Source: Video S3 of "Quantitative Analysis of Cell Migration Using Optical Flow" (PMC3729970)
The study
The authors film cranial neural crest cells in living zebrafish embryos and use an optical flow algorithm to measure how the cells move as a population, with and without ethanol exposure during early development.

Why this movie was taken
It is the example for the higher of two ethanol doses; untreated and 100 mM embryos were filmed in the same way. The embryo is sox10:EGFP, so neural crest cells are green; nothing else is labelled. Ethanol exposure began at 4 hours post-fertilization, and the embryo was mounted in agarose in medium with 200 mM ethanol. Single panel, frontal (dorso-frontal) view: dorsal/posterior at the top, anterior toward the bottom. Spinning disc confocal, stacks of 30 images 1 µm apart every 7.5 min, deconvolved; 48 frames covering about 6 h, from the 6–8 somite to the 20–22 somite stage. No clock or scale bar in the frames.

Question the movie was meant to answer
How do the green cells on the two sides of the head move over these six hours in 200 mM ethanol, in which directions, how far, and how alike are the two sides?

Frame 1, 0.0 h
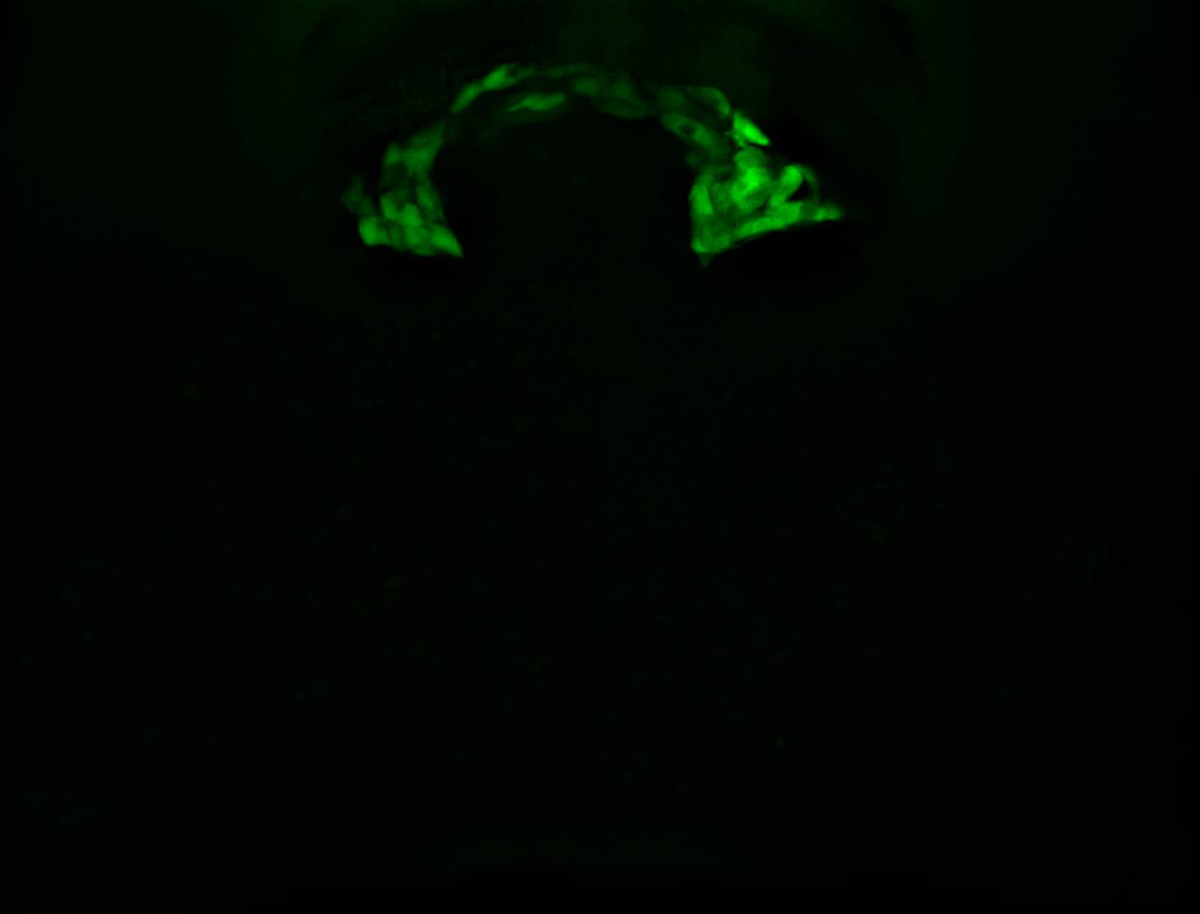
Cranial neural crest cells form at the border of the neural plate, leave the dorsal neural tube by epithelial-to-mesenchymal transition, and crawl on protrusions around the brain and eyes to build much of the facial skeleton, along with pigment cells, glia and some sensory neurons. In zebrafish generally, contact between cells and local guidance cues keep them in streams, and the anterior ones pass around the optic vesicles toward the front of the head. EGFP reports sox10 promoter activity, so the brain and eyes are present but unseen. The experiment asks whether ethanol, present since 4 hours post-fertilization, alters the direction, extent or left-right matching of this movement. It may act on survival, cytoskeleton or guidance signals, which this label cannot separate.

At the start, the crest is a continuous arch: a thin, sparse bridge of elongated cells across the dorsal midline joins two denser lateral groups. Neither group has entered the anterior territory; both end in abrupt fronts, probably against the unlabelled optic vesicles. The sides already differ. The group on the embryo's left (if the image is not mirrored) is broader and brighter, with cells stretched along its front, while its partner is narrower. Slight tilt in mounting could contribute, so ethanol cannot yet be blamed.

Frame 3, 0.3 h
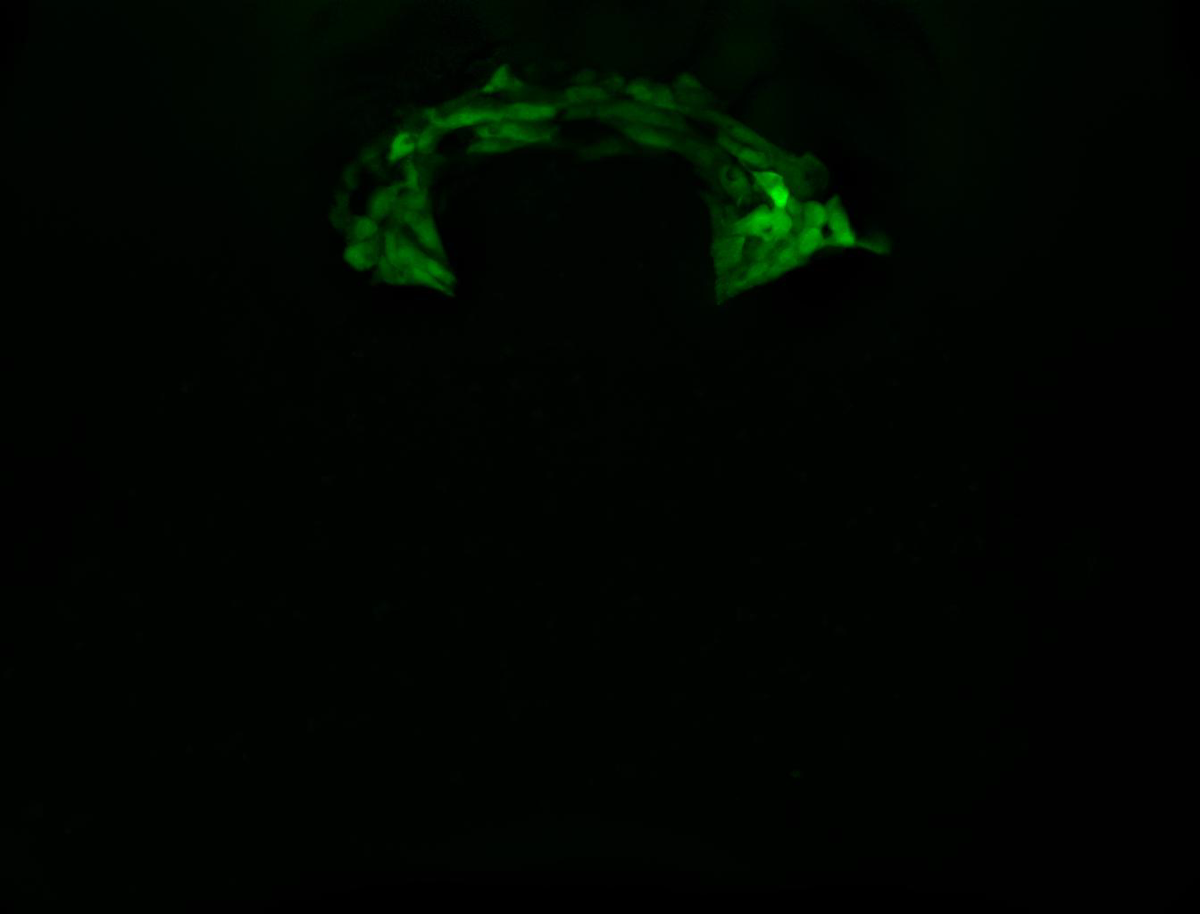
The crest arch moves anteriorly as nearly one unit, so much of this displacement is probably carried rather than crawled. The midline bridge and both lateral fronts advance by similar amounts, roughly one to two cell widths in 15 minutes. That is quick for neural crest crawling, and head growth or settling in the agarose could add to it. The two sides also spread apart by about one cell width, the left moving outward more than the right, so the arch is not simply sliding as a rigid piece.

Some movement goes beyond this shared shift. On the embryo's left, a cell at the lateral edge extends further outward as a thin process, consistent with protrusive migration around the presumed optic vesicle. One strongly EGFP-expressing cell there, probably the same cell throughout, rounds up and then becomes angular, showing active shape change despite ethanol. On the right, dimmer cells now line the lateral edge.

The bridge thickens into several rows of cells elongated across the midline; these may be arriving from behind or being carried into the imaged depth. The two fronts advance about equally, although the left group remains broader.

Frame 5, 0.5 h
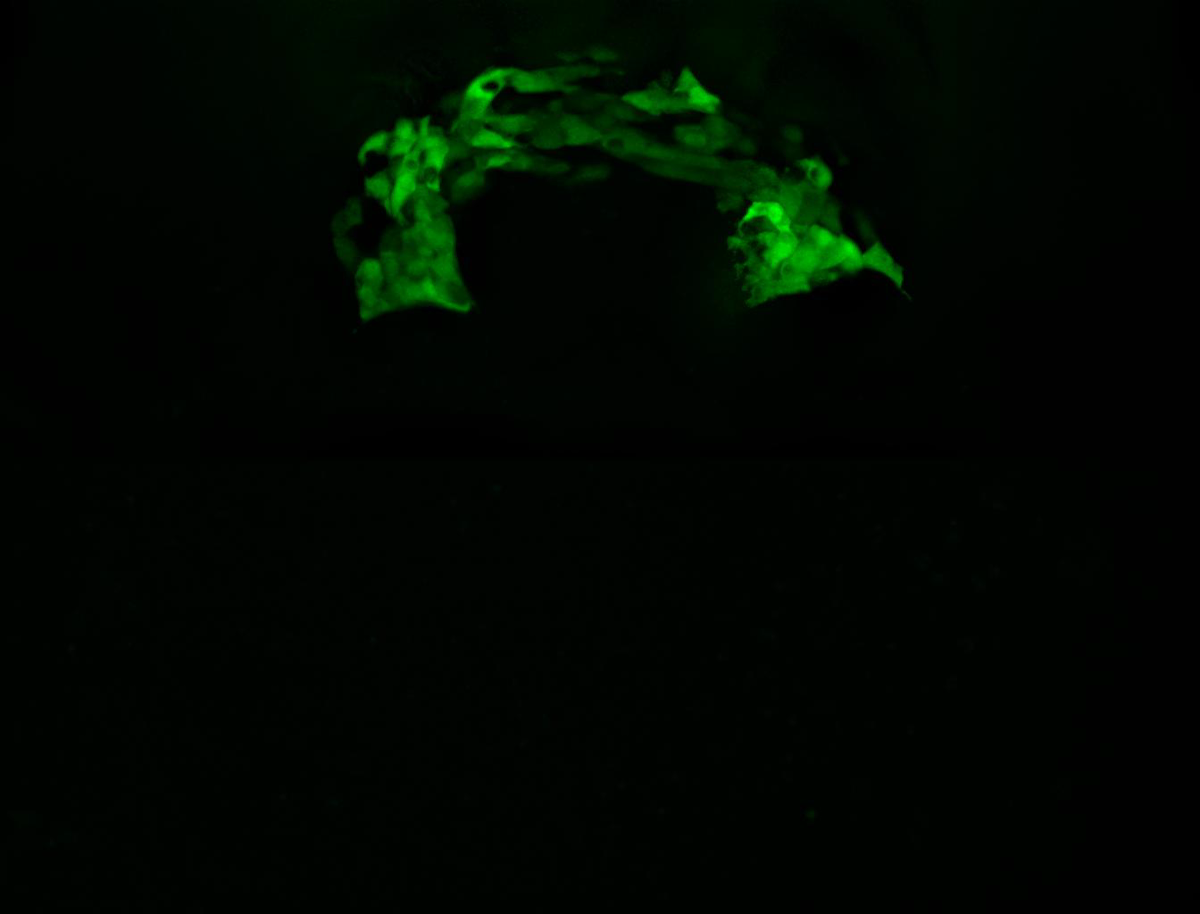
The shared anterior drift continues almost undiminished, but the left front no longer gains from it. The bridge and the right group move forward by about one cell width more, and the left group's posterior cells by nearly as much, so tissue carriage still dominates. The right front becomes broad and slightly concave between two pointed corners. The left front gains almost nothing although the cells behind it move up, so it is losing ground locally. Its medial edge draws back laterally and breaks from a smooth border into small knobs and strands, which could be blebs, retraction fibres or dying cells, though a depth shift could also cut the edge raggedly. Its outermost cell, however, broadens and sends a fine process outward and anteriorly, so migration there continues.

The bridge loosens into separate elongated cells with gaps between them. Several cells, in the bridge and on the left, now surround round dark spaces. These are probably vacuoles or unlabelled cells or debris being wrapped; zebrafish neural crest cells are known to engulf dead cells, but this label cannot identify the contents or an ethanol effect.

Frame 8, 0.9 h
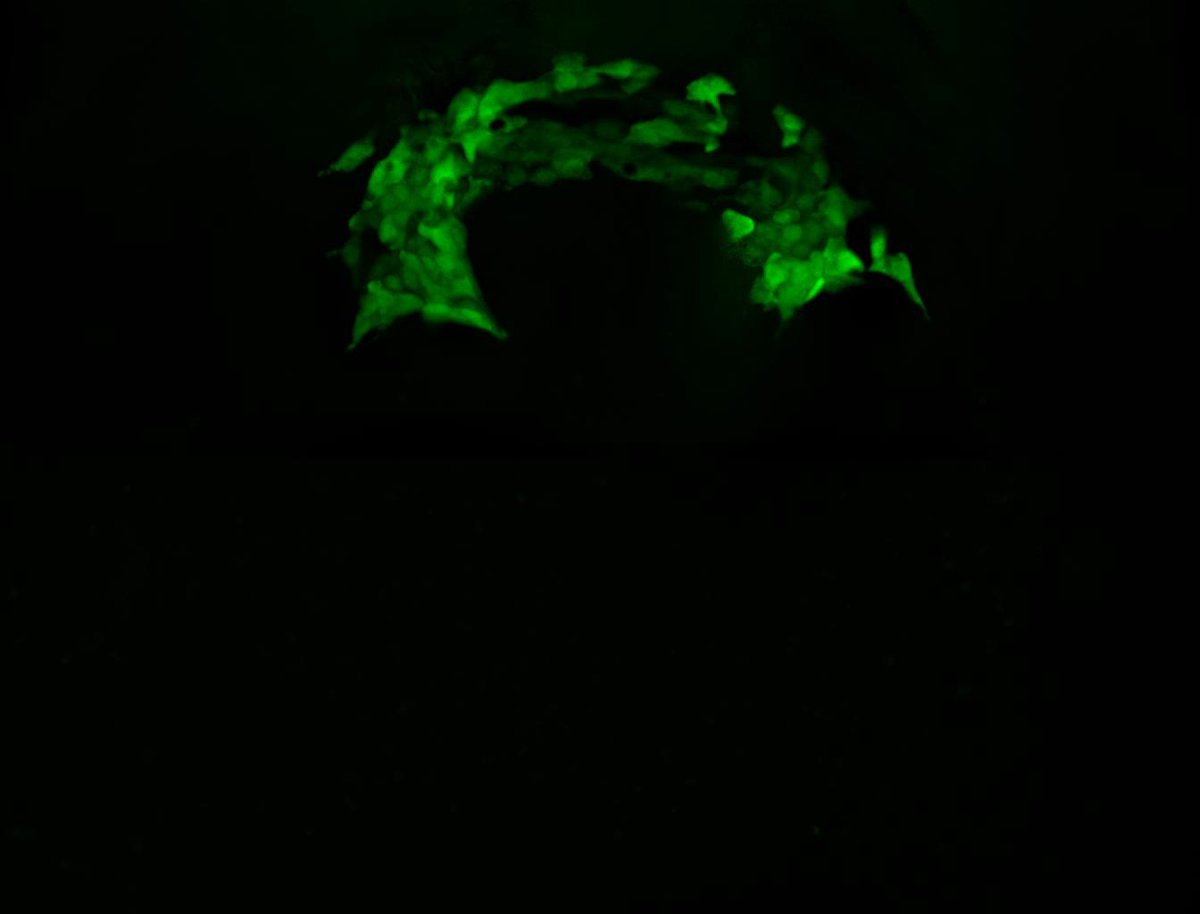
The crest on the embryo's right is beginning to split around an obstacle, probably the optic vesicle. Its two front corners lengthen anteriorly, the medial one also reaching toward the midline, while the front between them scarcely advances. Cells in zebrafish generally pass both sides of the eye, so these may be the starts of two routes. The bridge also moves anteriorly by a similar amount, so much of this gain is probably still carried; the deepening concavity is the better sign of local movement.

The left group lags anteriorly and its medial edge retreats further. There, a strongly expressing cell curved around a dark space contracts into a compact wedge, which could be retraction, early death or a change of depth. Its outermost cell moves outward and anteriorly, leaving only a thin link to the group.

Isolated cells now appear lateral to both arms, migrating out or entering the imaged depth. Dark spaces in the bridge persist and travel with it, favouring vacuoles or engulfed material over transient gaps.

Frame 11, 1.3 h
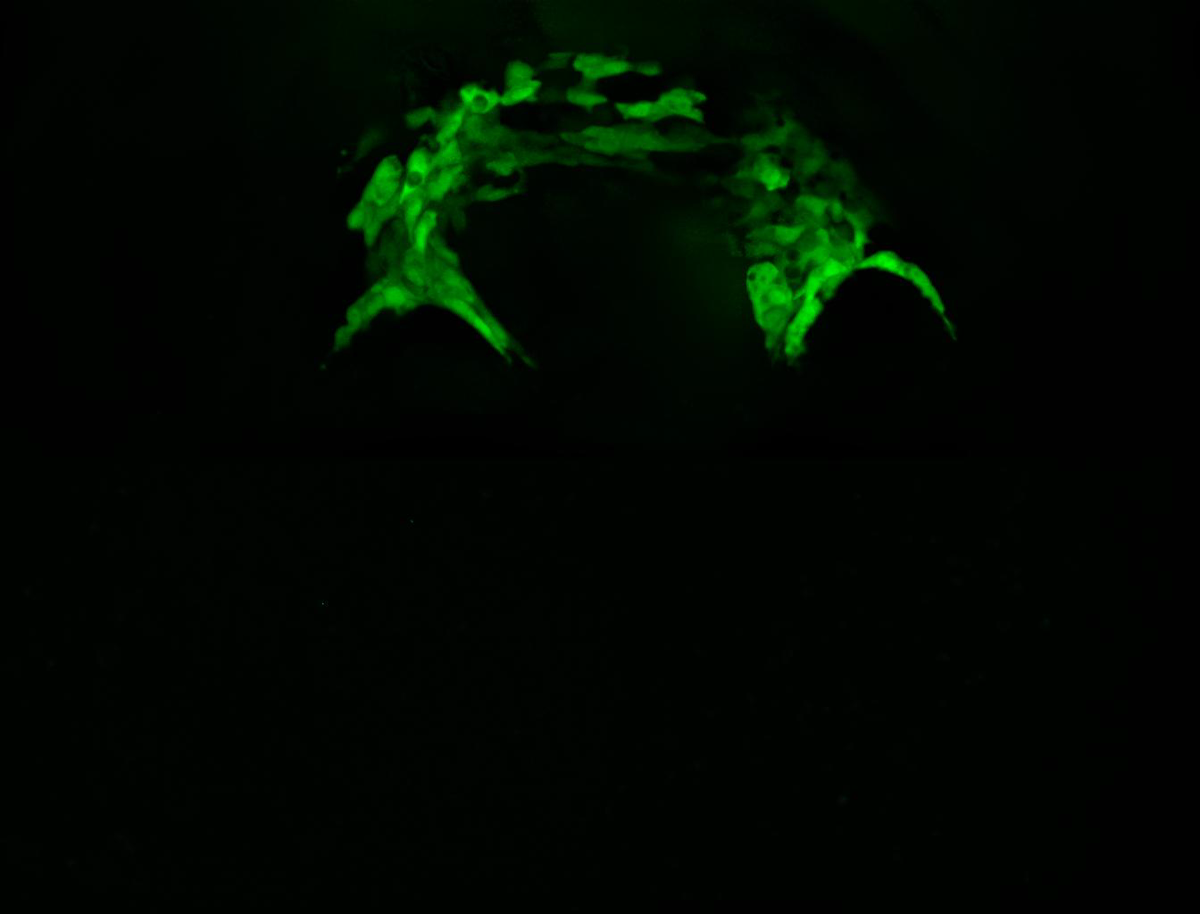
The crest on both sides now forks around what is probably the optic vesicle, with one limb on each flank. On the right, the concave front deepens into an inverted V, and its medial limb ends in several fine processes. On the left, the outer cells, which had been nearly detached, stretch into a continuous arc joined to the main group, while a medial limb lengthens. The tips gain about a cell width or more, but the bridge scarcely advances, so this is mostly local migration and elongation rather than carriage. Left and right now match better, and the left's earlier lag partly closes.

Behind the fronts, the right group narrows and loosens, probably as cells feed into the limbs. The bridge thins and its cells pull apart, leaving slender links. Together with the posterior part of the left group it also begins to slide toward the embryo's right, by up to a cell width, while the right group stays put.

The compact wedge on the left medial edge disappears within minutes, through death, dimming or a change of depth. A nearby bright cell or cluster contains several dark spaces, consistent with vacuoles or engulfed material; ethanol's role remains unknown.

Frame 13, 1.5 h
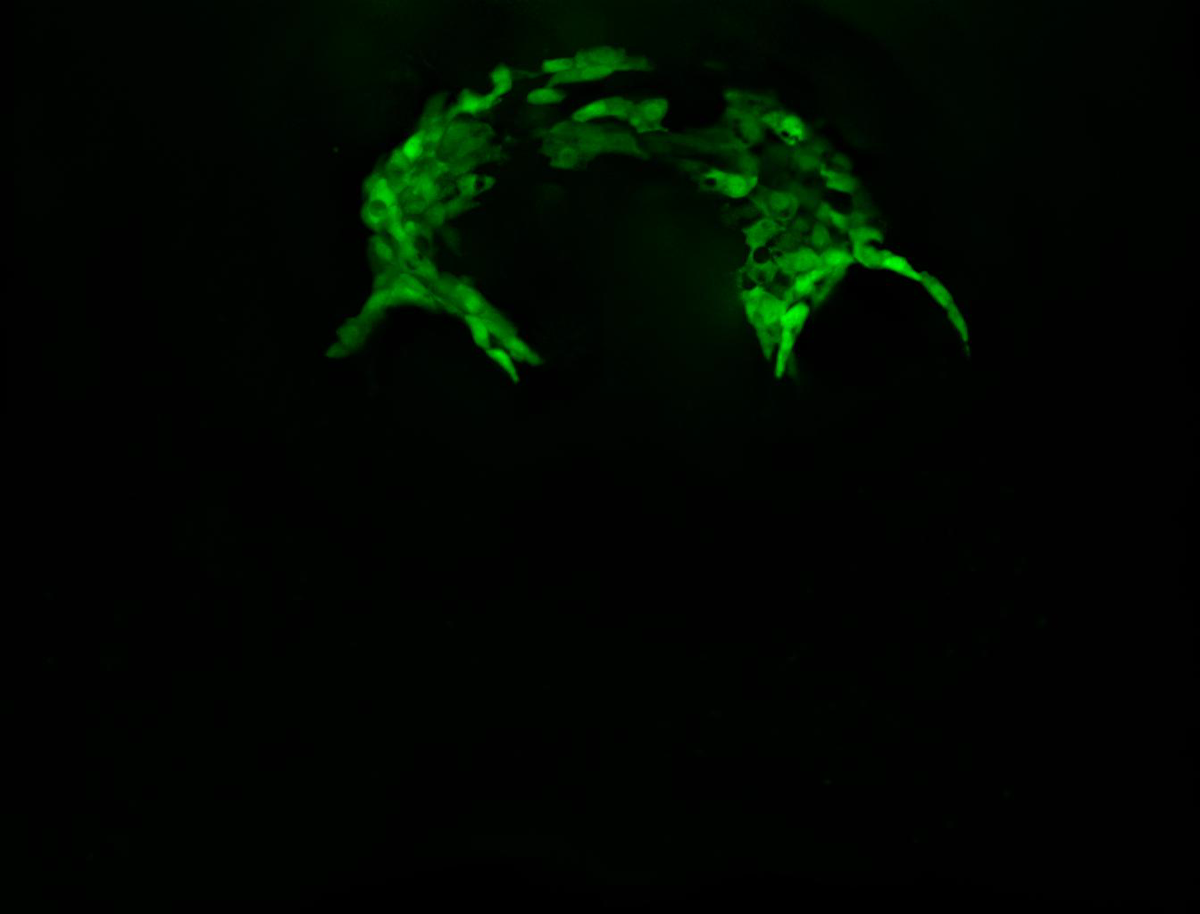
The crest keeps advancing around both presumed optic vesicles while the midline bridge starts to come apart. Both medial limbs and the left lateral limb gain roughly a cell width or less, with the bridge nearly stationary anteriorly, which again favours local crawling over carriage. On the right, the medial tip separates into two slender leading cells, while the lateral limb becomes blunter and gains less. The left lateral arc now looks like a few elongated cells joined end to end, so migration there is probably a chain of cells in contact.

The bridge cells shift toward the embryo's right by nearly a cell width, and the posterior part of the left group moves the same way almost as far. The right group hardly moves, so the two sides of the posterior crest are drawing closer together. Tissue converging on the midline or a roll of the head would fit a movement this widely shared better than bridge cells sorting one by one. Even so, a gap opens between the bridge and the right group, whose cells draw together into a more compact band.

Along the left medial edge, round dark spaces become larger or clearer within thin EGFP-filled rims, while the cells in front form a solid wedge. Swelling vacuoles, engulfed debris or wrapped unlabelled cells would all fit; cell death is not shown.

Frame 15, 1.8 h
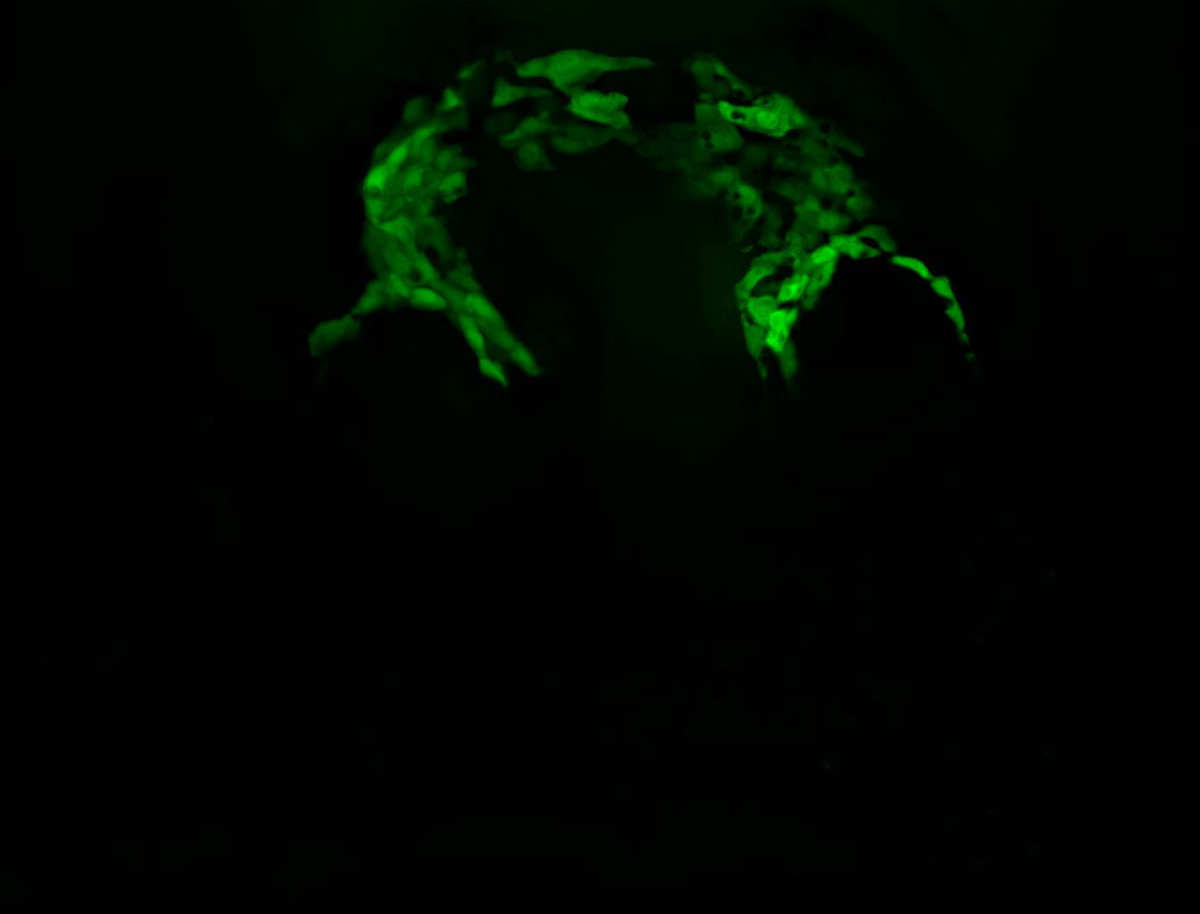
The leading crest cells change shape more than they advance. On the embryo's right, one medial tip cell stretches forward and then shortens again, so the limb gains little net distance; that looks like protrusion without lasting traction, or ordinary pausing. The lateral tip cell there does progress, moving outward about a cell width while trailing only a thin link.

On the left, the lateral chain breaks up into separate and beaded pieces as its tip barely gains ground. Cells are probably stretching apart, although thin links may be too dim to see and fragmentation of a dying cell is possible. The left medial limb stalls, with its pointed leader becoming blunter.

The lattice of dark spaces on the left medial edge turns ragged and then vanishes, leaving a notch. This favours rupture, death or clearance over stable vacuoles, but depth could also change. Similar spaces persist in nearby left cells and are scarcer on the right. The bridge and the posterior left group continue sliding together toward the right by over half a cell width, which again points to shared tissue movement or head roll more than to sorting of single cells.

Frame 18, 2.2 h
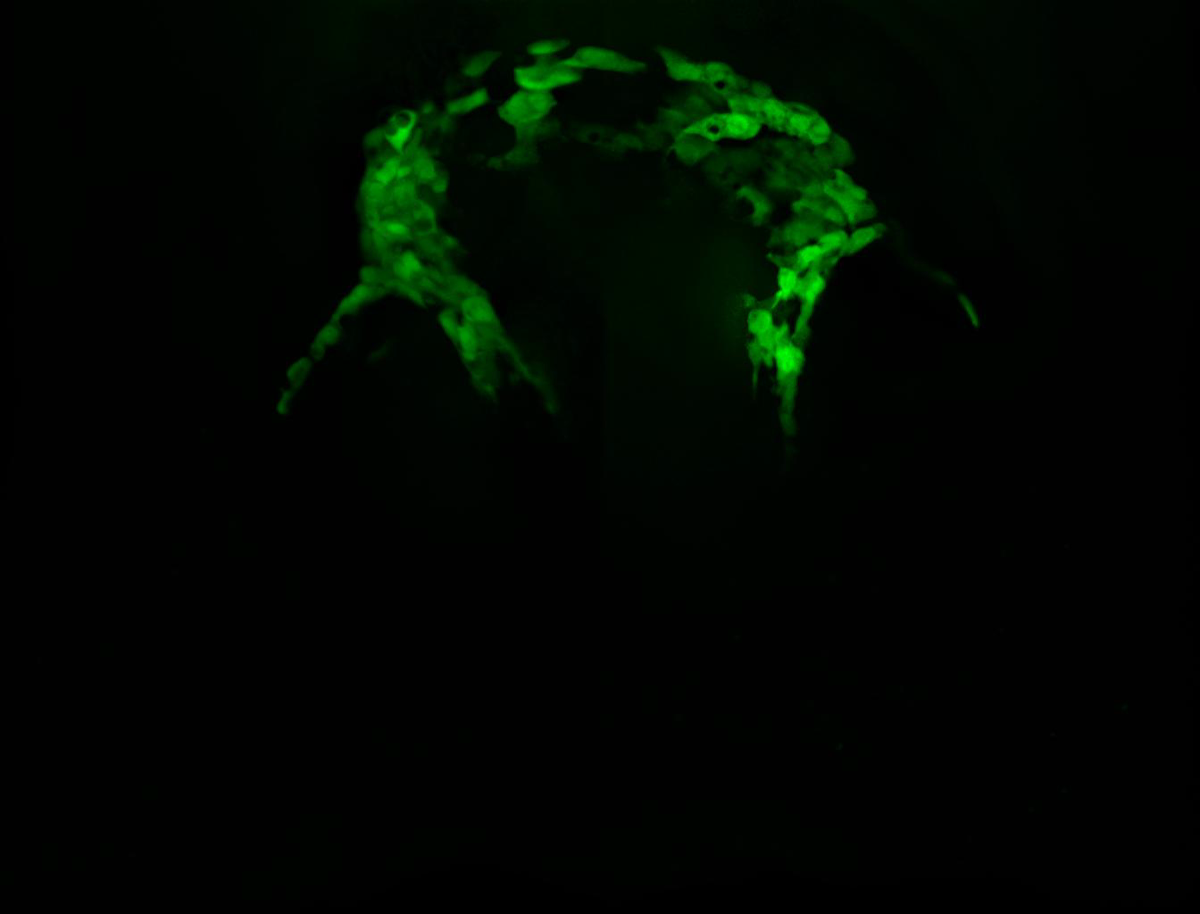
The leading crest cells resume advancing, but the two sides now use their routes unevenly. On the embryo's right, the lateral limb lengthens by two to three cell widths into a beaded chain of elongated cells; a dim tip appears ahead of the former leader, so a deeper cell coming into view probably explains part of that gain. In the medial limb there, one leader stretches and then shortens while its inner neighbour extends past it, so the lead changes hands.

On the left, the medial limb ends its stall and drives a tapered process forward by about two cell widths. The lateral chain gains nothing, thinning and dimming to a faint link and a short bright tip, through stalling, loss of cells or a change of depth.

The thin medial wall around another left dark space breaks, leaving a stub, as neighbours compact. This fits retraction or rupture, not proven death. Bridge cells keep moving right, leaving only dim links at the midline.

